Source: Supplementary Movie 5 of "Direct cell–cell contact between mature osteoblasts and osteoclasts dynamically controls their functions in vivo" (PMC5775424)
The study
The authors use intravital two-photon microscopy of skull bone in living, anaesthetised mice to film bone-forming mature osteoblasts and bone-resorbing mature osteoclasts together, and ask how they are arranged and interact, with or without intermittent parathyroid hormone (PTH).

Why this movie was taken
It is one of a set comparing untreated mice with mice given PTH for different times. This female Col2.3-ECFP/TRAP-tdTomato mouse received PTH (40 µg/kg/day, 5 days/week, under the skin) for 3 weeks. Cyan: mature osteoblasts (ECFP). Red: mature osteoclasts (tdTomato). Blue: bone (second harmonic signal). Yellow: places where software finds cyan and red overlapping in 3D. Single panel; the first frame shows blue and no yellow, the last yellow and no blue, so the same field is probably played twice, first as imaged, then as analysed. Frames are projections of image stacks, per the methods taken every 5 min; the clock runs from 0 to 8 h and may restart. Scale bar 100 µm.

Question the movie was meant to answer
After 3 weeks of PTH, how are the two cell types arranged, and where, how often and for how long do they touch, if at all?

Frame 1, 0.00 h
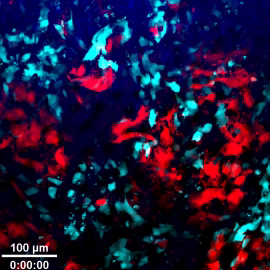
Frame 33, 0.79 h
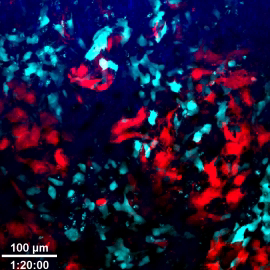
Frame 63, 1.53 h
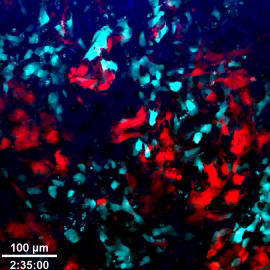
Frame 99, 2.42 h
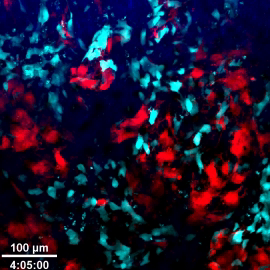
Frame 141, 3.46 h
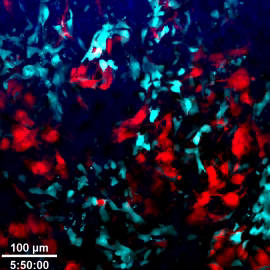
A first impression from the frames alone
Osteoblast lengthens while its tip stays at the osteoclast edge, as if tethered to it. Seen: at the start a compact osteoblast abuts a broad osteoclast. As the osteoclast narrows and later compacts, the osteoblast becomes a long stalk whose forked foot remains beside it for eight hours, and this pair is marked in every overlap sample. Inference: an adhesive contact may anchor the osteoblast tip so that the retreating osteoclast draws the cell out, or the osteoblast may actively grow after the osteoclast. Either would make this more than passive proximity, and a mechanical link between the mature cells is not explained by the background. Alternatives are independent elongation along a bone or matrix surface, or a different part of the cell entering the projection.

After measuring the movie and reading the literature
Bone-forming cell lengthens beside a bone-eating cell
One bone-forming cell changes over eight hours from a compact block to a thin forked stalk while staying beside a bone-resorbing cell, but its movements do not consistently follow that neighbour and some bone-forming cells lengthen with no marked contact, so a tether is possible but not shown.

The limits come first. This is one pair of cells in a projection. Depth, adhesion and force cannot be tested here.

The shape change is real. A compact osteoblast beside a broad osteoclast becomes, over eight hours, a narrow stalk with a forked foot. Its length rises from about 20 to 29 um and its width falls from 17 to 11 um, while its area hardly changes and the field does not drift. The software marks overlap in 17 of 17 half-hourly samples, though the mark swells over the foot late on, when the osteoclast's bright body has shrunk.

Is the osteoblast tied to the osteoclast? I first argued that it lengthens mainly at its far end. Checking five thresholds removed that argument: the foot moves first, 4-5 um in the first 1.5 h, and the upper end follows at 2.5-3.25 h by an amount that depends on threshold. In that first interval the osteoclast's centre also shifts downward by about 7 um, which a tether would predict. But most of that shift comes before the foot's fastest advance, it arises from the osteoclast's lower part, and the corner beside the osteoblast stays still. Over eight hours foot and osteoclast centre do not move together (r -0.10 and -0.28), and late on they move in opposite directions. The prong does not follow the retreating edge, then grows to it when it is nearly still, and withdraws. Two results go the other way: foot and osteoclast flank correlate at 0.51 in the short first 2.5 h, and cell length correlates with the edge at 0.42-0.55 over the movie, though not in the uncropped first 3.25 h.

Contact is not needed for lengthening. Among tracked osteoblasts never marked as overlapping, 2 of 20 lengthened by 1.3-fold or more at nearly constant area; among those marked in at least 9 of 17 samples, 2 of 12 did. A second segmentation gave 3 of 23 and 3 of 10. These counts are too small to exclude an effect of contact. In two of four other movies osteoblasts visibly lengthened or sent out processes.

The likeliest reading is ordinary osteoblast shape change beside a reshaping osteoclast. The source paper, all six figures viewed, already reports contacts lasting to the 480 min limit and osteoclast projections that keep contact, but I found no osteoblast elongation in it. Later work measured osteoblast shape and motility in the same reporter mice. What remains is one possible case of an osteoblast keeping touch.

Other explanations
(a) Osteoclast pulls the cell out through an adhesive tip, about 10%. For: early downward co-movement, 17 of 17 yellow, length-edge correlation. Against: contact corner still, no consistent following, opposite movement late.
(b) Osteoblast actively keeps touch, about 15%. For: prong grows to the osteoclast at 5-6.5 h; yellow 17 of 17; flank r 0.51 early. Against: prong withdraws, foot then slides past, one cell, gap up to about 4 um at 3-5.5 h.
(c) Cell tilting or another part entering the projection, about 10%. For: projections only; the upper end merges with fixed specks and a neighbour. Against: nearly constant area and signal. Depth cannot be tested.
(d) Contact repulsion as in PMC5482063: included in the autonomous/active group and not separable; in culture the protrusion collapses within minutes, here adjacency lasts 8 h.
(e) Display or software overlap: yellow covers most of the foot at 7.5-8 h while the bright osteoclast has compacted, so yellow is not an adhesion measure. The first 0.5 h also has blocky compression in the red, which weakens the early osteoclast measurements.

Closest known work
Nearest: PMC5775424, the source (opened): long contact and osteoclast projections that keep contact are already there; what is left is that in one pair the osteoblast changes shape too.
PMC7076033 (opened): same reporters, intravital; osteoblast shape and motility measured, PTH increases motility. Differs: ectopic BMP-2 bone, days, mainly spindle to cuboidal, no contact link.
PMC5482063 (opened): osteoblast protrusions collapse on touching osteoclasts and new ones form away from contact. Differs: culture, minutes, repulsion.
PMC4420268 (opened): PTH elongates and mobilises Dmp1-GFP cells. Differs: culture, 48 h, no osteoclasts.
PMC6759523 (abstract only): osteoblast motility and dendrite extension.
A search for osteoblast-osteoclast pulling found nothing on point, openly licensed abstracts only.

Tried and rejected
Drift and splices. The 'growth mainly at the far end' argument: withdrawn after five thresholds. Raw-level prong-edge r 0.65 and foot-edge r 0.66: trends, and the edge mask excluded osteoblast pixels; redone with a red-only edge. Foot against edge is negative, -0.24 to -0.39 (p 0.03-0.33). Field-wide aspect ratio 1.82 -> 2.04, p 0.10; near p 0.15, far p 0.24, so no field-wide elongation shown. Individually followed comparison cells were partly picked because flagged as elongating: lengthened by 5 um or more in 3 of 7, shortened in 2 of 7; the a check counts are the fairer test. One of those cells, (43,81), also had r 0.39/0.12 with the target's osteoclast edge. Automatic linking is noisy: the (178,78) cell is 2.2x in a check but 24 -> 27 um alone; the target itself merges with its neighbour. Upper-left spindle: segmentation failed, visual only. Upper neighbour's change depends on threshold, not used.

